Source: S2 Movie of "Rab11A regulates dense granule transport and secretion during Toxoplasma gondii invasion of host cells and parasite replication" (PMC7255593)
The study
The authors ask what Rab11A does in the parasite Toxoplasma gondii, using antibody staining, live imaging, and parasite lines that express normal or inactive Rab11A. Parasites are grown inside human foreskin fibroblasts, where they replicate within a vacuole.

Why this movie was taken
It is part of the basic description of Rab11A in living intracellular parasites. The parasites express normal Rab11A fused to mCherry, with its level controlled by the inducer Shield-1, and IMC3-YFP, an Inner Membrane Complex protein that outlines the parasite cortex. No drug treatment is mentioned for this movie. Left panel: mCherry-Rab11A alone, in greyscale. Right panel: the same vacuole with mCherry-Rab11A in red and IMC3-YFP in green. Spinning-disk confocal with a super-resolution module, 2 frames per second; the printed clock runs from 00:00 to 00:24 (about 24 s). There is no scale bar in the frames.

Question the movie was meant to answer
Where is Rab11A found in intracellular parasites, relative to the cortex marked by IMC3, and what, if anything, changes in its distribution over time?

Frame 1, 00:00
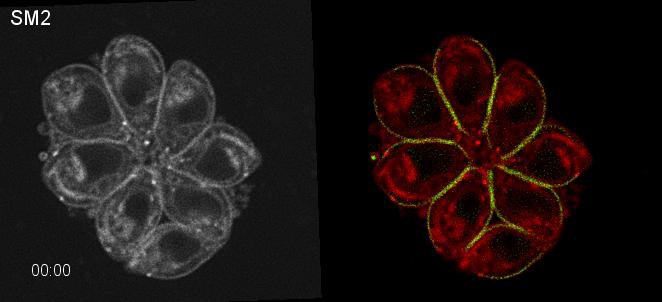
Eight *Toxoplasma* tachyzoites share one vacuole inside a fibroblast, arranged as a rosette typical of synchronous division from a single invader. The narrowed basal ends of seven converge on the centre, where dividing parasites usually stay connected around a residual body, and their apical ends point outward; the lowest parasite is wedged outside its two neighbours and does not reach the centre in this optical section. Each parasite is wrapped in a plasma membrane over the Inner Membrane Complex, flattened sacs backed by a protein meshwork that contains IMC3.

Rab11A is a molecular switch: in other cells its GTP-bound form sits on recycling and secretory vesicles and recruits motors and tethers for delivery to the surface. Earlier *Toxoplasma* work tied it to plasma membrane delivery at the end of daughter formation (PMC2622761). The movie asks which membranes carry it and whether they move.

Rab11A now occupies several pools. It lines the cortex alongside IMC3, though this resolution cannot separate plasma membrane from IMC. It also fills patches and curved bands mostly on the apical side of a dark, probably nuclear, area, plausibly Golgi and endosome-related membranes; Shield-1-stabilised Rab11A partly overlapped an endosomal marker in that earlier study. These bands lack matching IMC3, which argues against their being daughter buds. Bright Rab11A puncta, probably vesicles or vesicle clusters, sit along the cortex and gather near the basal poles and central region. One frame cannot show whether they are travelling or docked.

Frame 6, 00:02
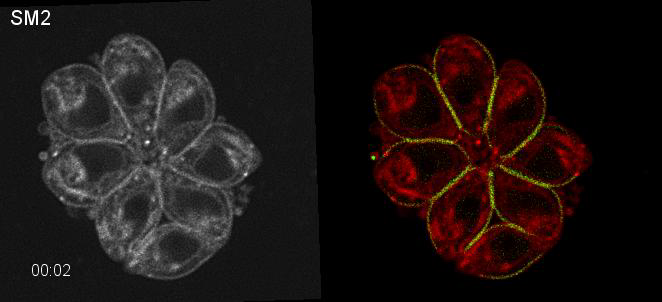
Rab11A divides into a mobile vesicle pool and steadier membrane pools. Between the two upper-left parasites, a bright Rab11A punctum travels apically along the shared lateral cortex during the first 1.5 s, covering about a tenth of a parasite length in small successive steps (roughly 0.5 µm/s if these parasites are the usual 7 µm long). That fits motor-driven transport, probably by myosin on actin: directed runs of *Toxoplasma* Rab6 vesicles nearly stop when actin is disrupted but continue after microtubule loss, though about 30% less often (PMC7880465). By 00:02 it has dimmed, and a weaker punctum now sits further apically on the same boundary. This could be the same vesicle after a longer jump or a second one, which half-second sampling cannot settle. In a lower-right parasite, another punctum shows up briefly inside the cytoplasm and is gone by now.

Other puncta hardly move. The brightest one in the central region stays put, so it is probably docked or held in residual body membranes. Cortical puncta on either side of the left parasite's apex, and one beside the right parasite's apex, also hold their places. Their position suggests docking near the apical annuli, gaps in the IMC where dense granules are thought to be secreted (PMC10857790), but this is a guess. The apical Rab11A bands keep their general positions while their fine texture shifts, as expected for a remodelling Golgi-endosomal compartment. The IMC3 cortex is unchanged, so the parasites themselves are not moving.

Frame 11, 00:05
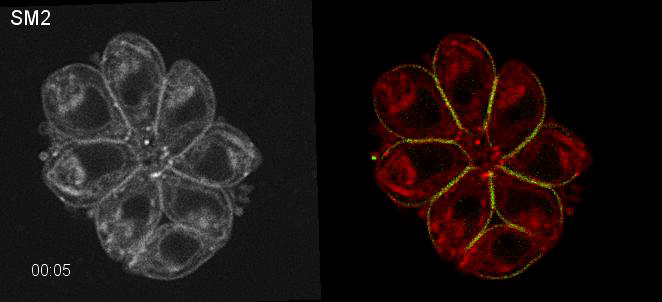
Rab11A-positive membranes are gathering at the basal poles, where the parasites meet around the centre of the rosette. Over about two seconds, a Rab11A spot builds up at the basal end of the boundary between two lower parasites, from faint to among the brightest in the vacuole. Beside the right-hand parasites, one or two basal puncta become a small cluster. Its gradual build-up is more than flicker and fits vesicles arriving and collecting, perhaps to deliver membrane to the basal pole or the residual body connecting the parasites. No incoming tracks are resolved, so clustering of local vesicles or movement into focus could also explain it. The brightest central punctum remains in place, supporting a tethered pool.

On the boundary between the two upper-left parasites, the punctum beyond the end of the first carrier's run now holds one position. If it is the same vesicle, transport ended in docking at the lateral cortex.

In the top parasite, the curved Rab11A band beneath the apical cortex, broader and patchier at the start, has become narrower and straighter, possibly an endosomal tubule or sheet reshaping or turning within the optical section. IMC3 shows no matching band and its cortical outline is unchanged, so Rab11A membranes are reorganising within a stable parasite cortex.

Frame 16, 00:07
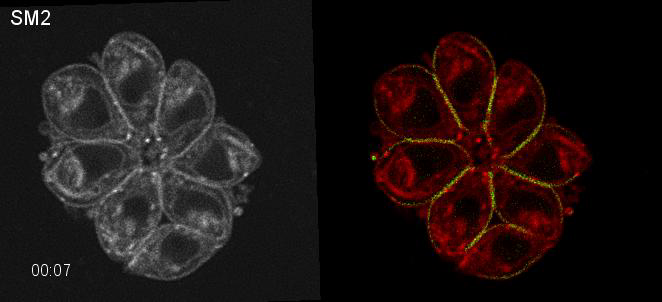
The basal Rab11A pool turns over within seconds. The bright accumulation between the two lower parasites changes shape, breaks into several smaller puncta around the basal ends at about 00:07, and is then much dimmer. The cluster beside the right-hand parasites also thins out. So the gathering seen earlier was transient rather than steady build-up. Vesicles probably met briefly at the basal poles, then separated, fused, shed Rab11A or left the focal plane. No single path can be followed well enough to choose between these, and the loss is too local for general bleaching to explain.

The punctum nearest the centre keeps its place, still fitting a tethered pool, while small puncta are now evident at the upper parasites' basal ends. The top parasite's curved apical band has persisted, so it is a membrane structure lasting at least seconds. IMC3 outlines are unchanged, so this traffic needs no visible cortical remodelling.

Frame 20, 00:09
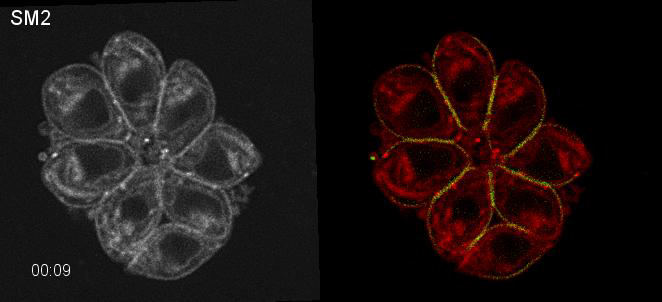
Rab11A carriers begin to move toward the basal poles along the parasite sides. On the boundary between the left and lower-left parasites, a punctum that had held still for about two seconds sets off around 00:08 and covers nearly a tenth of a parasite length basally by 00:09. That start after a pause fits release from a docking site followed by motor-driven transport. At 00:09 a second punctum appears on the boundary between the right and lower-right parasites, and a faint one appears just inside the upper-left parasite. On the boundary between the two upper-left parasites, the docked punctum still holds its place.

At the basal poles, exchange is quicker. A punctum at the base of the boundary between the top and upper-right parasites shines at about 00:08, is lost in the next half-second and is back at almost the same site by 00:09. Another flashes once at the base of the lower boundary. Such visits fit vesicles crossing the focal plane or fusing and being replaced, and the frames cannot separate these. Beside the right-hand parasites, the basal cluster becomes compact and bright again, so its earlier thinning was not a lasting loss; this site probably collects or tethers vesicles repeatedly. The most central punctum still has not moved.

In the left parasite, the rounded apical Rab11A loop has opened into a bar and curved strands, through membrane remodelling or tilting within the optical section. The IMC3 outlines remain steady.

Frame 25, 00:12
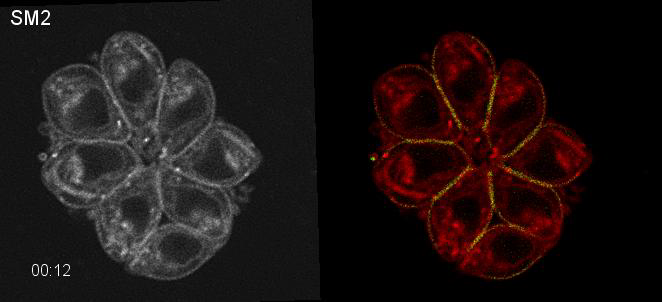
Rab11A carriers run basally along two lateral boundaries at once. The one between the left and lower-left parasites has covered about a fifth of a parasite length since 00:08 and slows near the basal pole by 00:11. On the boundary between the right and lower-right parasites, the punctum that appeared at 00:09 moves about an eighth of a parasite length toward the base by 00:12, brightening on the way. Two similar runs in different parasites are hard to explain by focus or by the whole vacuole shifting. They fit motor-driven delivery of membrane to the basal end, although the motor is not visible here.

Within the upper-left parasite, the faint punctum seen at 00:09 lingers beside the lateral cortex, and at 00:12 a bright, elongated Rab11A structure occupies nearly the same place. The carrier was therefore probably already there and came into focus, gained Rab11A or was joined by another vesicle, rather than arriving from afar. Its shape could be a short tubule, two vesicles close together or one moving fast during the exposure.

The central punctum stays fixed but starts to dim. The cluster beside the right-hand parasites persists but merges into a more continuous curved shape, consistent with vesicles tethering or fusing there. The top parasite's apical band also persists. IMC3 outlines stay steady, so Rab11A carriers are moving against a stationary cortex.

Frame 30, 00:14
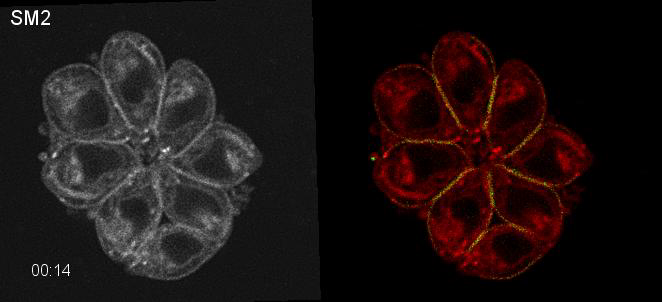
A Rab11A carrier moves toward the basal pole of the upper-left parasite, giving a direction to the elongated structure noted at 00:12. It rounds into a compact punctum and shifts basally in small, successive steps, about a tenth of a parasite length over two seconds, then fades in place by 00:14. The spot at that parasite's basal tip was already there while the carrier was still bright, so it is a separate structure, and the carrier is lost short of the tip through fusion, Rab11A release or a change of focus.

This is the third readable basal run, against one apical run, so traffic goes both ways but mostly basally in this sample. Other *Toxoplasma* vesicles that depend on actin also travel both ways (PMC7880465). Stepwise movement in one direction favours motor-driven transport, perhaps by myosin on actin, over free diffusion. The carrier between the right and lower-right parasites stalls just short of the basal end and dims, which fits tethering at the end of a run.

A second punctum appears at the top parasite's base around 00:14, beside the still-fixed but dimmer central punctum. The cluster beside the right-hand parasites stretches into a short rod, then becomes irregular again, so that site is a remodelling membrane group rather than a rigid structure. IMC3 outlines hold still.

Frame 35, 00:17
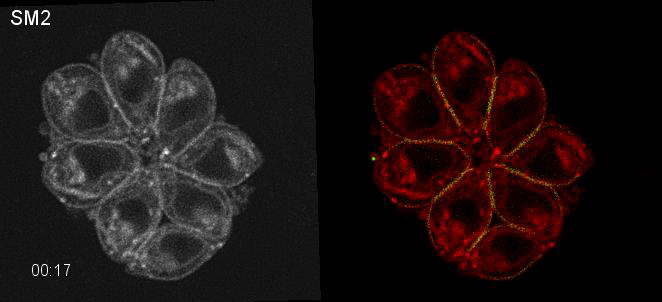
Rab11A carriers stay docked on the lateral and outer cortex while the basal pool thins. The punctum on the boundary between the upper-left and top parasites stands out more clearly now, but it has held this spot since about 00:02, well over ten seconds. Another persists on the outer cortex of the lowest parasite for more than three seconds. Such long residence contrasts with the moving carriers and fits stable tethering rather than vesicles about to fuse; no fusion is visible.

At the basal poles, the pool thins except at one site. The punctum at the upper-left parasite's basal tip, a site occupied in most frames since the start, disappears by 00:16, through fusion, Rab11A release or loss of focus. The cluster beside the right-hand parasites instead draws into a compact, bright punctum, consistent with tight tethering or merging. The central punctum keeps its place but is now clearly dimmer than at the start.

The top parasite's apical band persists. IMC3 outlines are unchanged.

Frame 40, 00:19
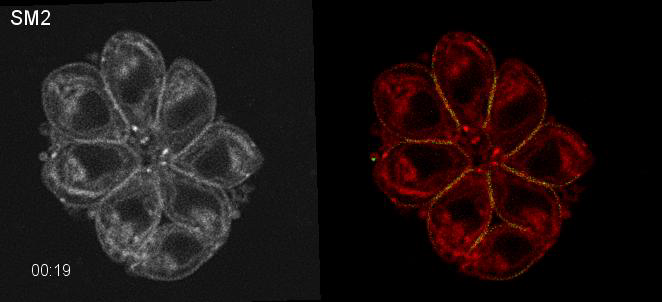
Rab11A carriers are repopulating the basal poles after the thinning seen before. Near the base of the boundary between the upper-left and top parasites, a faint punctum creeps basally from about 00:16, reaches the boundary's tip and by 00:19 has brightened into one of the strongest in the vacuole. This track accounts for the bright basal punctum as an arrival along the cortex, although a rise into focus may add to its brightening. It is a fourth basal run and is distinct from the docked punctum further up the same boundary, which has not moved. Another punctum appears by about 00:18 at the base of the lower boundary and stays for over a second, long enough to suggest tethering.

The cluster beside the right-hand parasites separates into neighbouring puncta around 00:18, then forms a rod with a smaller punctum beside it. Its earlier compaction was therefore probably close tethering rather than irreversible fusion. The punctum nearest the centre remains in place.

In the left parasite, the apical Rab11A strands look loop-like again, so that compartment changes shape reversibly or tilts through the focal plane. IMC3 outlines remain unchanged.

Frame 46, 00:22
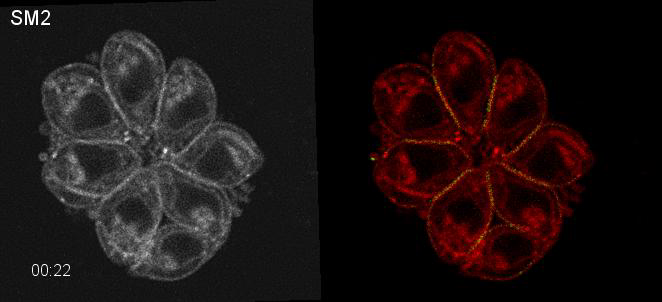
Rab11A carriers leave most of the basal poles again, and a new group collects at the upper-left parasite's basal end. The bright punctum at the tip of the boundary with the top parasite dims by about 00:20 but can still be followed until about 00:22. Around 00:21 other puncta appear to its side, in or against the upper-left parasite; one brightens within half a second, and they form a close pair that persists to 00:22. Because the earlier carrier is visible at the same time as the new spots, the pair is not simply that carrier after a step. It sits where a basal punctum had been held until about 00:15, which fits fresh vesicles, or vesicles rising into focus, tethering at a reused docking site.

The punctum at the base of the lower boundary is gone soon after 00:20, and the right-hand cluster loses its smaller neighbour, leaving one stable bright punctum. The central punctum is faint after dimming gradually over the past ten seconds. Rab11A signal overall has not fallen, so it is slowly losing Rab11A or drifting out of focus.

The top parasite's apical band persists and IMC3 outlines are unchanged, so this exchange continues without visible cortical remodelling.

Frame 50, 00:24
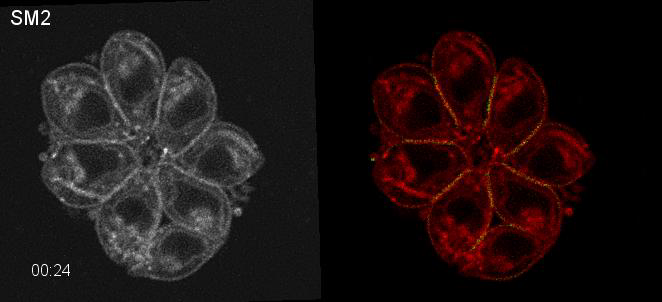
The Rab11A pair at the upper-left parasite's basal end loosens and dims. Its brighter member creeps toward the rosette centre in small steps that began around 00:21 and continue to 00:24, while its partner becomes irregular. This fits carriers leaving a shared docking site, possibly toward the residual body that links the parasites; vesicles have been seen moving between parasites there in other work (PMC5375643), but no track here crosses from one parasite to another. The small spot still nearer the centre is the old central punctum, now faint. The punctum beside the right-hand parasites stays bright, making it the most stable bright basal site now. The docked punctum on the boundary between the two upper-left parasites also remains.

In the left parasite, a Rab11A band along one lateral side becomes sharper and straighter, perhaps an extending tubule or a membrane sheet tilting into focus. A small round Rab11A-positive body just outside a lower-right parasite brightens again at 00:23 and is still visible at 00:24, probably membrane in the vacuole space.

IMC3 outlines keep their shape; the vacuole's edge has crept outward by only one to three percent of a parasite length since the start, by slight spreading or focus drift. Over 24 seconds, Rab11A therefore keeps steady cortical and apical pools, while vesicles run along the cortex, mostly basally, and repeatedly collect and disperse at the basal poles.

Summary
Rab11A divides between steady membrane pools and mobile carriers in eight rosetted tachyzoites. It lines the cortex beside IMC3 and fills patches and curved bands apical to the probable nucleus, plausibly Golgi-endosomal membranes that feed the carriers, though budding was not seen. These bands reshape within seconds; the top parasite's is present from the start, narrows by about 00:05 and persists to the end.

Carriers move along the parasite sides. One runs apically between the two upper-left parasites in the first 1.5 s. Four run basally: between the left and lower-left parasites (00:08–00:11), between the right and lower-right parasites (00:09–00:12), inside the upper-left parasite (00:12–00:14) and, faintly, down the upper-left/top boundary (00:16–00:19). Each covers about a tenth to a fifth of a parasite length in small steps, which favours motor-driven transport. Others stay docked: a punctum on the upper-left/top boundary holds its place from about 00:02 to the end, and puncta flanking the apices of the left and right parasites do so throughout.

At the basal poles, carriers gather by 00:05, disperse around 00:07, return by 00:19, then collect at the upper-left parasite and loosen by 00:24. The cluster beside the right-hand parasites repeatedly compacts and loosens, which fits reversible tethering. IMC3 outlines hold their shape throughout, apart from slight outward creep, so this traffic needs no visible cortical remodelling. IMC3 signal falls steadily by about two thirds while Rab11A does not, which is probably bleaching.

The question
The movie answers this partly. Rab11A lies along the IMC3-marked cortex, in apical cytoplasmic membranes without matching IMC3, and in puncta at the lateral cortex and basal poles (00:00 shows all of these). Its cortical pool is stable, while many of its puncta redistribute within seconds: the basal poles differ between 00:00, 00:07, 00:19 and 00:24, and the frames from 00:08 to 00:14 give the best directional movement. The movie cannot separate plasma membrane from IMC, identify the apical compartment, or tell fusion from Rab11A release or loss of focus. It also has no test of function, and tagged Rab11A under Shield-1 control may not match endogenous levels.

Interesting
1. Rab11A puncta recur between the basal poles, in the central area lacking clear IMC3 outlines, and one creeps toward that area from 00:21 to 00:24. Carriers may pass between parasites through the residual body, as other vesicles can (PMC5375643). Recurrence is clear; exchange is a guess. Photoactivating Rab11A in one parasite and watching its neighbours, with and without actin or myosin disruption, would test it.

2. Carriers travel both ways but mostly basally, four readable runs against one. This could reflect the polarity of cortical actin, a destination at the basal pole, or chance in a small single-plane sample. Confidence is good that runs occur and low for the bias. In other work, Rab6 vesicles also move both ways and depend on actin much more than on microtubules (PMC7880465). Faster volumetric imaging with an actin marker, then actin or microtubule disruption, would test this.

3. Small round Rab11A-positive bodies lie outside the parasites: one beside the left parasite also carries IMC3 signal, and one beside a lower-right parasite brightens at about 00:07 and again from 00:23. They could be shed parasite membrane or out-of-plane parasite tips. Their presence is fairly certain, their origin is not. Z-stacks, correlative electron microscopy and a vacuole membrane marker would help.

4. Rab11A puncta flank the apices of the left and right parasites for all 24 s. They may be vesicles tethered at apical annuli, gaps in the IMC where dense granules are thought to be secreted (PMC10857790). Their stability is certain, the identity a guess. An annulus marker such as Centrin2 would test it.

